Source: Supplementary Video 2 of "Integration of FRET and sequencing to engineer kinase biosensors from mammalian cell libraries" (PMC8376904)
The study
The authors build FRET biosensors for the tyrosine kinases Fyn and ZAP70, vary the substrate sequence in large libraries in human HEK293T cells, sort cells by FRET signal and sequence the variants. In these self-activating (saFRET) sensors an active kinase domain is fused to the sensor itself.

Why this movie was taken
It compares two Fyn saFRET sensors in live HEK cells, given PP1, an inhibitor of Src family kinases including Fyn. Left panel (EGTYHWF): a library variant with substrate EKIEGTYHWF. Right panel (WT): the parental sensor, substrate EKIEGTYGVV. Each sensor carries ECFP and YPet; colour shows the ECFP/FRET emission ratio, from blue (0.2, low) to red (0.5, high). By design, phosphorylation of the substrate raises the ratio. Colour gives the ratio; brightness follows fluorescence intensity. Widefield fluorescence; the printed clock runs from 0.0 to 36.0 min, and a "PP1" label is printed in the later part. Frame interval not stated. Scale bars 10 µm.

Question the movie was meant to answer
How does the ECFP/FRET ratio of each sensor behave over time before and after PP1, and how do the two sensors compare?

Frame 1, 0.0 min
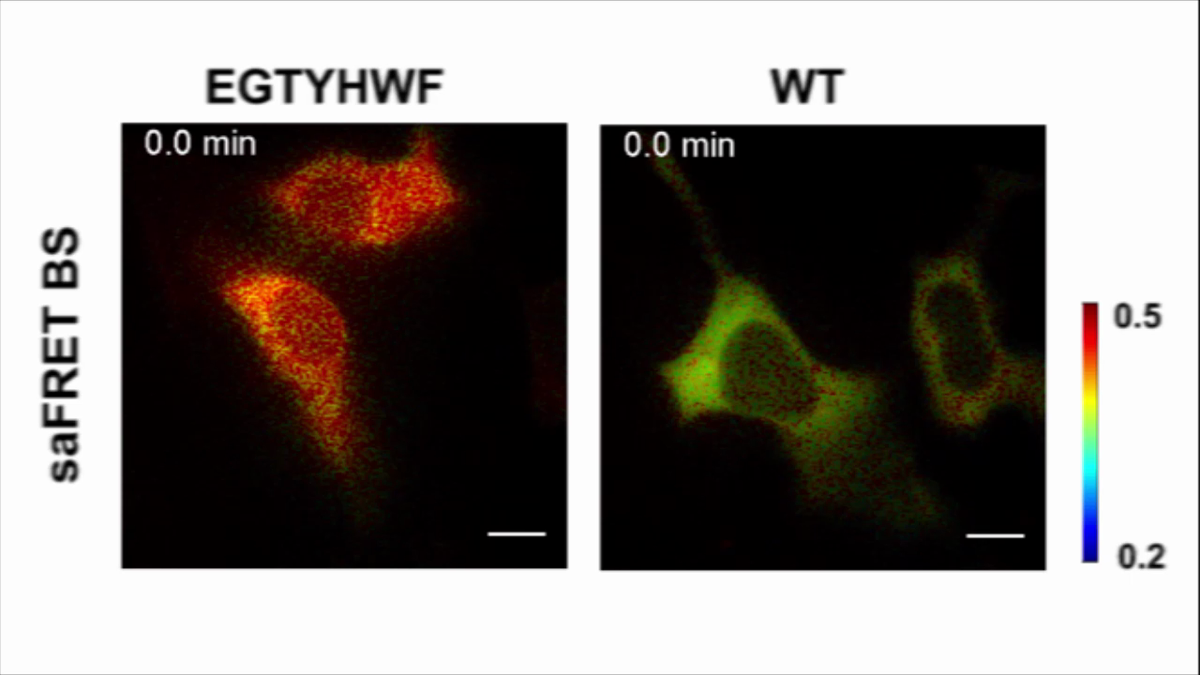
Each of these HEK cells carries a one-molecule kinase assay: an active Fyn kinase domain fused to a tyrosine substrate, held between ECFP and YPet. In sensors of this family, the phosphorylated tyrosine is typically captured by an SH2 domain in the same molecule, which changes the protein's shape, weakens energy transfer and raises the ECFP/FRET ratio. Cellular phosphatases remove the phosphate, so the ratio should reflect a balance between the two activities. PP1 blocks the kinase's ATP site, and will test how much of each signal depends on continuing kinase activity.

No PP1 label is shown yet, so this is the baseline. The EGTYHWF cells already sit near the top of the scale, roughly 0.43–0.48, while the WT cells lie mostly near 0.38–0.40. The simplest reading is that Fyn keeps more of the variant substrate phosphorylated, but an intrinsic difference in unphosphorylated FRET could contribute; the drop after PP1 should help separate these. Sensor fluorescence fills the cytoplasm and is weaker over the nuclei, especially in WT, probably because so large a fusion enters the nucleus poorly. Ratio speckle in dim regions is mostly noise, not local signalling.

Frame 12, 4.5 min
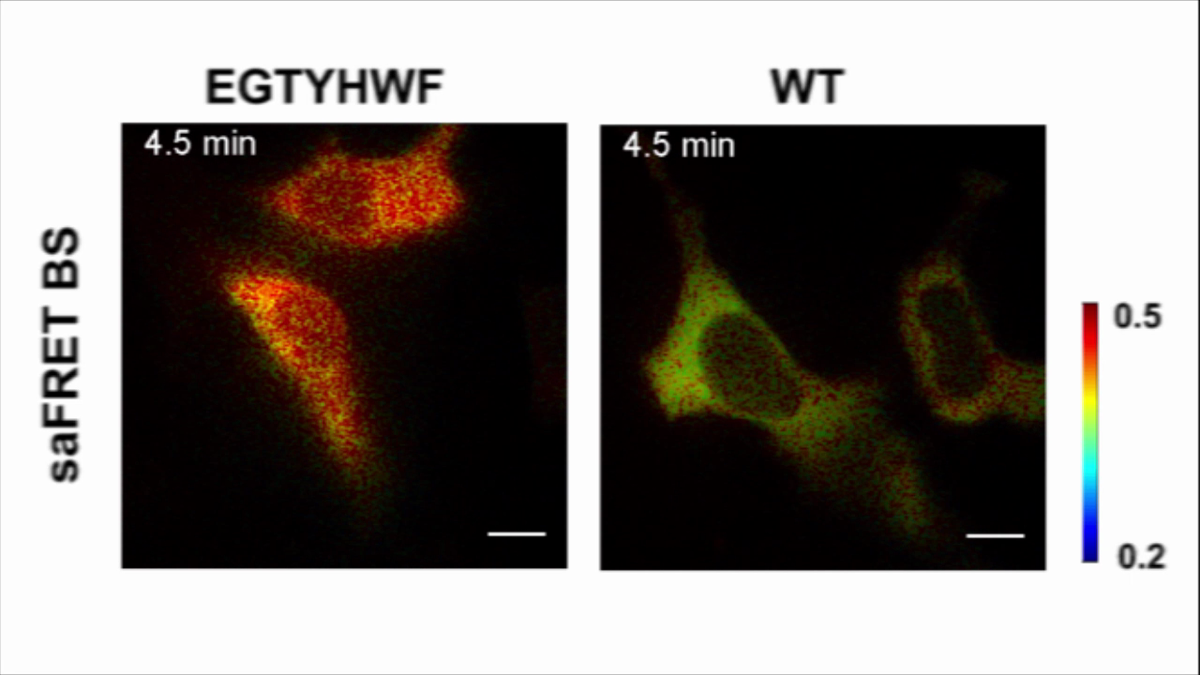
Both sensors hold their starting levels through these 4.5 minutes, with no PP1 label yet, so each appears to be at a steady state. The EGTYHWF cells stay around 0.43–0.48 and the WT cells mostly near 0.38–0.40, with no sustained rise or fall across the interval. That is expected when the kinase is fused to its own substrate and always active: phosphorylation has had many hours since expression began to come into balance with phosphatase activity. A flat ratio cannot tell rapid phosphate turnover from slow; only blocking the kinase will expose the removal rate.

The gap between the variant and parental sensors also persists, so it is not a momentary fluctuation, though its cause is still open. Both WT cells read about 0.02 higher at 4.5 min than at 3.0 min; a step shared by two separate cells is likelier to be an imaging offset than a simultaneous change in Fyn activity.

The main WT cell is already drawing in its long upper process: the far part thins while the base broadens toward the cell body. Since PP1 has not yet been added, this retraction begins as ordinary cell movement rather than a response to the inhibitor.

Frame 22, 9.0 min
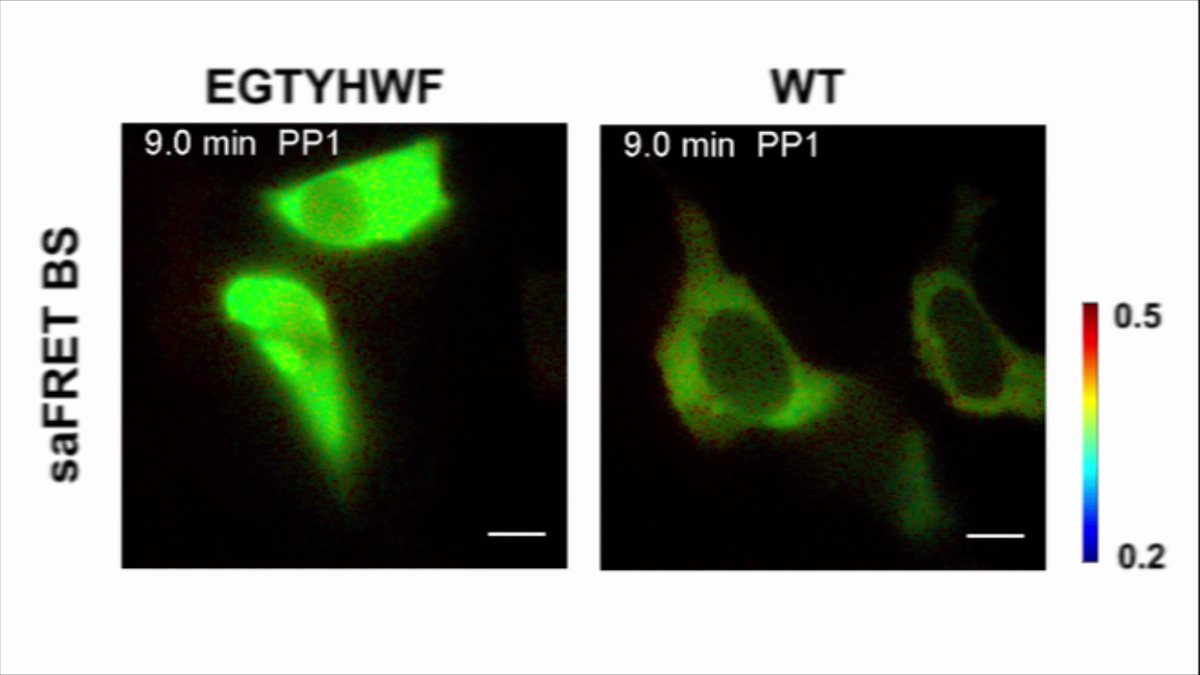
PP1 has stopped Fyn from rephosphorylating its fused substrate, and cellular phosphatases are presumably now stripping the phosphate off within minutes. The EGTYHWF cells hold their high ratio through 6.0 min, fall to about 0.40 at 7.5 min, when the PP1 label first appears, and reach about 0.35–0.36 by 9.0 min, in both cells and throughout the cytoplasm. So the steady baseline hid rapid turnover. A kinase-dead Fyn sensor in the same study's control movie shows no such fall after PP1, which ties the drop to kinase activity. An SH2 domain need not slow this: single SH2 domains of ZAP70 release phosphotyrosine in about a tenth of a second [PMC8892339].

The WT cells have not yet fallen at 7.5 min and slip only by 9.0 min, from about 0.38–0.41 to 0.36. That later start may reflect drug arrival rather than the substrate, if the two panels were separate dishes. With the sensors nearly level at this moment, much of the baseline gap was kinase-dependent phosphorylation, rather than an intrinsic FRET difference. The variant cells also brighten, as recovered energy transfer to YPet could produce, though focus may contribute.

The main WT cell reshapes too: the broad sheet beyond its nucleus thins in the middle while a brighter lobe gathers beside the nucleus, and its long process is now a short stump. The process began shortening before PP1, so weaker Src-family adhesion signalling is at most part of the cause.

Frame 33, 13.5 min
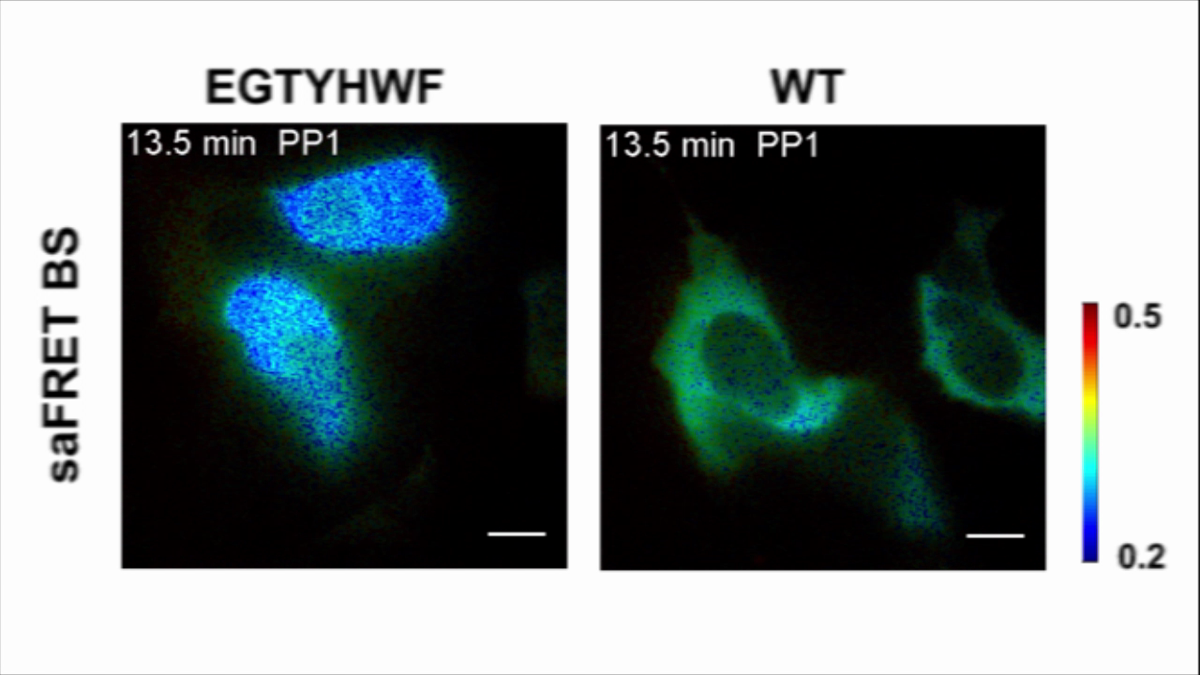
Phosphatases keep stripping Fyn's unreplaced phosphates from both sensors, and the variant now drops below the parent. The EGTYHWF cells fall stepwise from about 0.36 to 0.33 at 10.5 min, 0.30 at 12.0 min and roughly 0.26–0.28 by 13.5 min, with no plateau yet. The WT cells, which began falling one time point later, lose less and reach about 0.32–0.34, lowest in the thick lobe beside the nucleus.

The crossover shows that the baseline gap understated how much of the variant's signal depended on Fyn. WT may have a higher unphosphorylated ratio, retain phosphate longer, or be biased by background in its dimmer cells. The upper variant cell's nucleus lags its cytoplasm, but similar offsets at dim edges make background likelier than slow nuclear dephosphorylation.

The variant cells' pointed ends become blunter, possibly from weakened Src-family adhesion signalling, although blurring points to focus drift as well.

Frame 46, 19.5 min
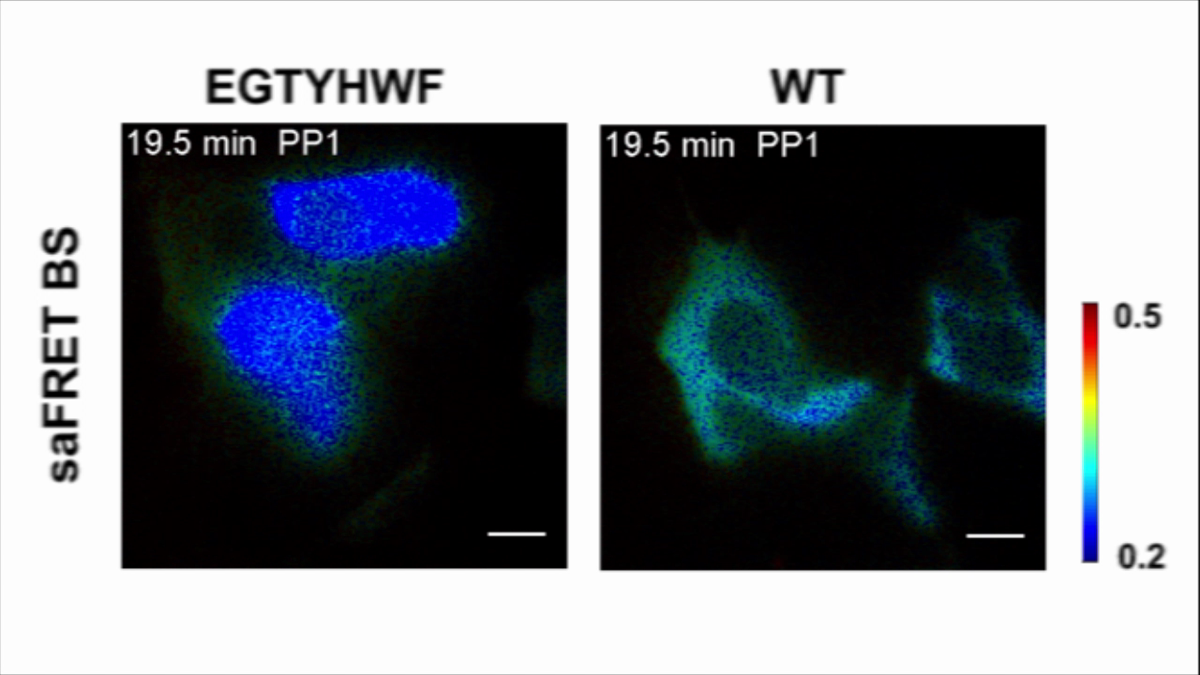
Phosphatases have removed most of the phosphate that can be lost from the variant, so its fall is slowing: fewer phosphorylated molecules remain to act on while PP1 holds Fyn off. The EGTYHWF cells go from about 0.27 to 0.25 by 16.5 min, then only to roughly 0.24 by 19.5 min. That curve fits a first-order decay approaching its unphosphorylated floor, though the darkest part of the scale makes small further drops hard to see.

The WT sensor is slowing as well. The main cell falls to about 0.31 by 16.5 min and then changes by little more than its scatter, reading about 0.30 at 19.5 min, with the lobe beside the nucleus near 0.28; its neighbour reads about 0.29. Both remain above the variant. Because the two sensors slow down together, slower dephosphorylation of WT is a less likely reason than a higher resting ratio, a resistant phosphorylated fraction or background. The upper variant cell's nuclear region still reads slightly high and speckled where sensor is dim, again favouring background.

The main WT cell blunts at its top while its lobe lengthens and the thin sheet beyond it narrows to a tail; the lower variant cell broadens. Altered Src-family adhesion signalling is possible, but ordinary motility is too.

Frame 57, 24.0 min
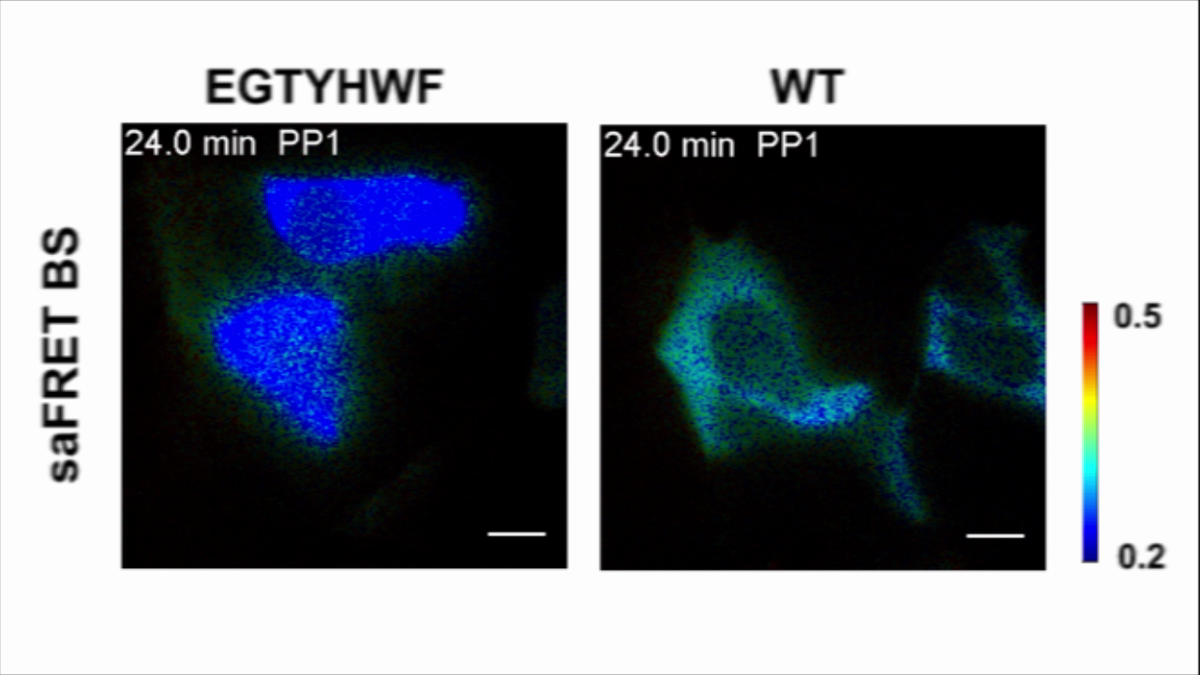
The variant sensor is close to its floor: with Fyn still held off by PP1, phosphatases have little removable phosphate left to act on. The EGTYHWF cells stay near 0.24, close to where the display stops showing further drops. The lower cell's tapered end briefly matches the low ratio of its body as it brightens, which fits a stronger signal over background rather than fresh dephosphorylation. The upper cell's nucleus, though still dimmer and speckled, now reads much nearer its cytoplasm, so the nuclear sensor has also lost most of its signal.

The WT sensor shows no clear further loss: the main cell stays near 0.30–0.31 and its neighbour near 0.29–0.30, with its lobe unchanged. A level WT ratio above the variant favours a higher resting ratio, a phosphatase-resistant or PP1-insensitive fraction, or background over simply slower dephosphorylation. The neighbour is dimmer than the main cell yet reads lower, so background cannot be the only influence.

The WT tail narrows further and leaves a fine strand stretched to its neighbour, probably a retraction fibre. The upper variant cell lengthens slightly, so the cells remain motile, but that cannot be tied to PP1.

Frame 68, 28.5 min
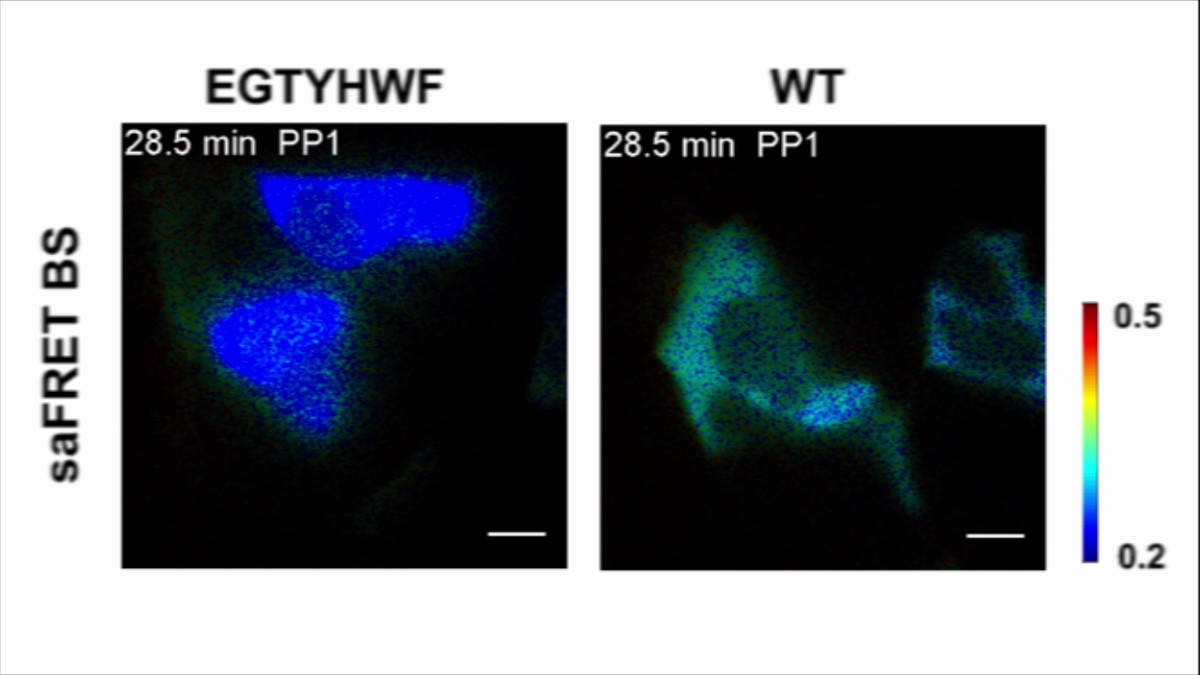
Fyn remains blocked and the variant sensor has settled at its floor: the EGTYHWF cells hold near 0.24 throughout, with no rebound. Either PP1 still occupies the kinase, or any kinase escaping it adds phosphate too slowly to outpace the phosphatases. The lower cell's tapered end dims and reads speckled again, within the noise.

The WT cells also stay level, the main cell around 0.30–0.31 and its dimmer neighbour near 0.28, both above the variant. Two flat, separate levels make slow phosphate removal from WT a still weaker explanation, leaving a higher resting ratio, a persistent phosphorylated fraction or background.

The main WT cell, whose upper end had been withdrawing, now pushes it outward by about 3 µm, turning a spiky edge into a smoother peak. Its motility therefore resumes with PP1 present. The fine strand to its neighbour is still faintly visible at 27.0 min but not at 28.5 min; a small focus change could hide such a thin structure.

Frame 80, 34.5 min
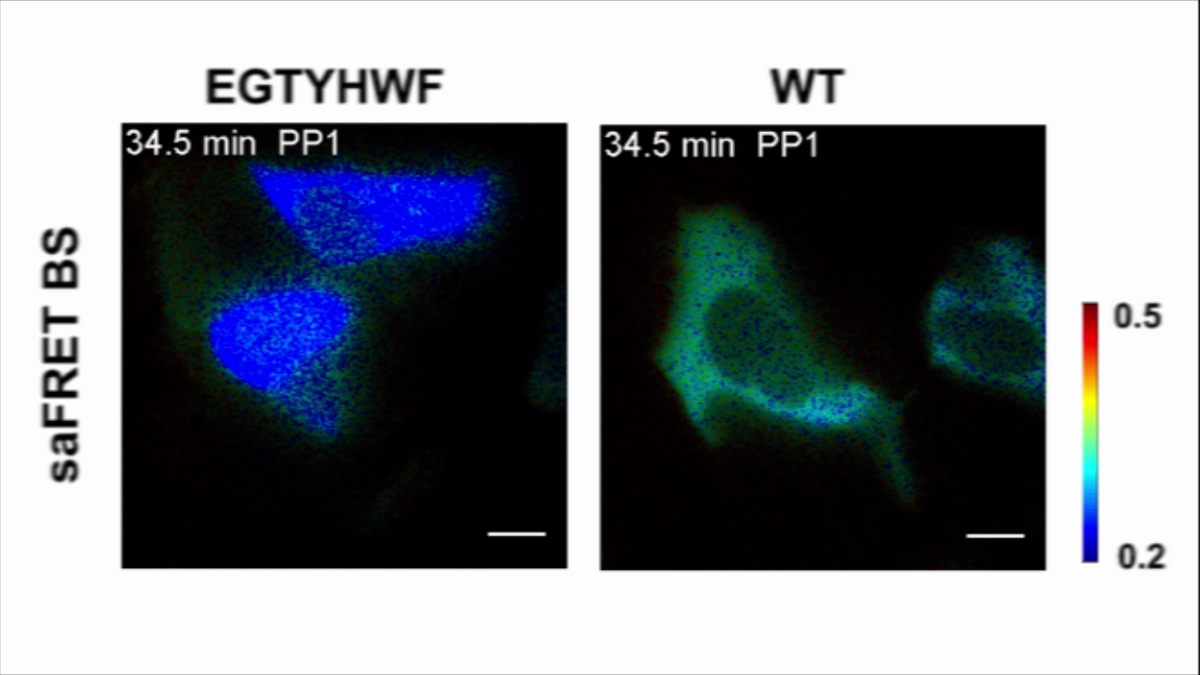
Fyn remains inhibited with no recovery in the variant: the EGTYHWF cells stay near 0.24 as the upper cell lengthens by a further 3–4 µm and the lower cell's tapered end thins or dims. That tip becomes speckled with higher values, much like the faint haze around the cells, so the change is better explained by background than by new phosphorylation.

The WT readings are steady to 33.0 min and then step up by about 0.01–0.015 at 34.5 min, in the main cell, its perinuclear lobe and the neighbouring cell together. A simultaneous step across separate cells, no larger than the one seen before PP1, is probably an imaging offset; slight kinase recovery should build up more gradually, though it cannot be excluded. The main cell's compact lobe flattens along the nucleus but stays about 0.03 below the cytoplasm on the far side of the nucleus, so its changing shape does not explain the rise.

The main WT cell's upper edge advances about 3 µm more while its tail shortens, as in ordinary cell translocation. A fine strand toward the neighbour is faintly visible again at 30.0 min, and by 34.5 min only a short stub remains.

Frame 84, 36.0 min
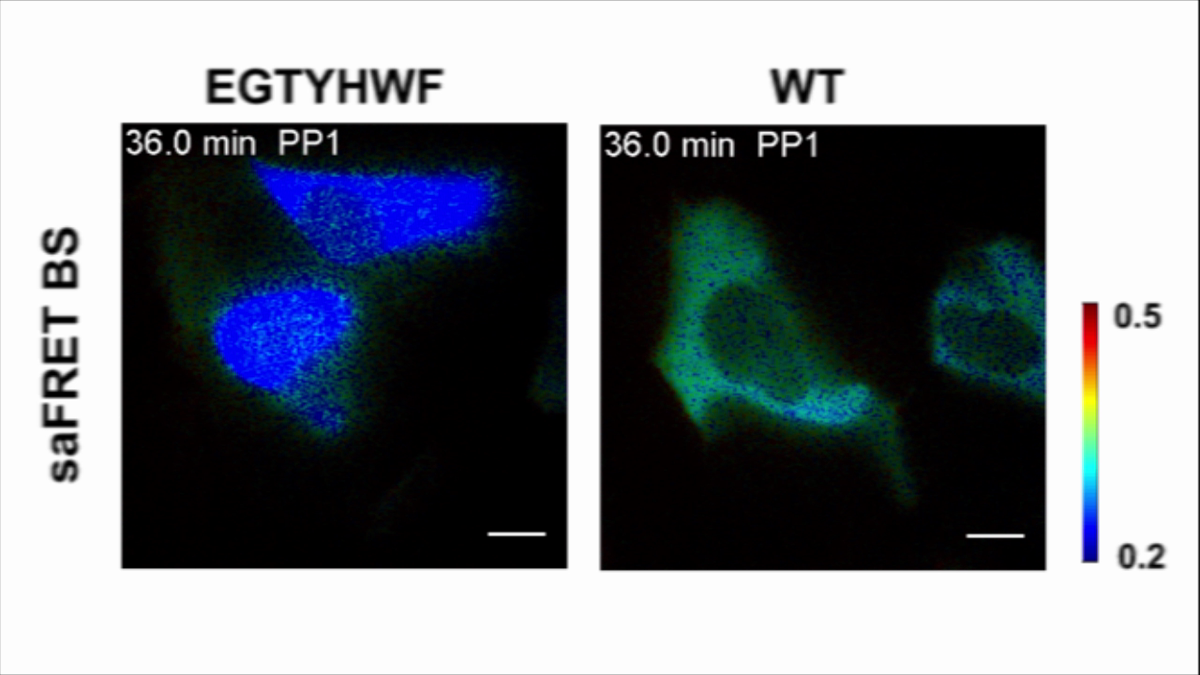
Both sensors finish at steady, separate levels with Fyn still inhibited: the EGTYHWF cells stay near 0.24 and the main WT cell near 0.32, with its neighbour near 0.30, so neither sensor shows clear rephosphorylation. The main WT cell's upper edge advances slightly and rounds, and the fine strand toward its neighbour is again hard to see.

Over the whole movie, the variant lost about 0.2 ratio units, the main WT cell about 0.06–0.08 and its neighbour about 0.1. Half of the variant's fall came within about 3 minutes of the PP1 label, so phosphatases turn its phosphate over quickly and its high baseline needed continual Fyn activity. WT began falling one time point later but then settled over a similar few minutes, so the sensors differ mainly in the size of the response, not in its speed. Probably the HWF residues after the tyrosine make it a better Fyn substrate; Src-family kinases favour a bulky hydrophobic residue three places on [PMC5889215], though the parental valine is hydrophobic too, and tighter SH2 capture or a larger shape change could also widen the response. With so few cells, WT cells that differ from each other, and background probably lifting dim regions, the size of the advantage is less certain than its direction.

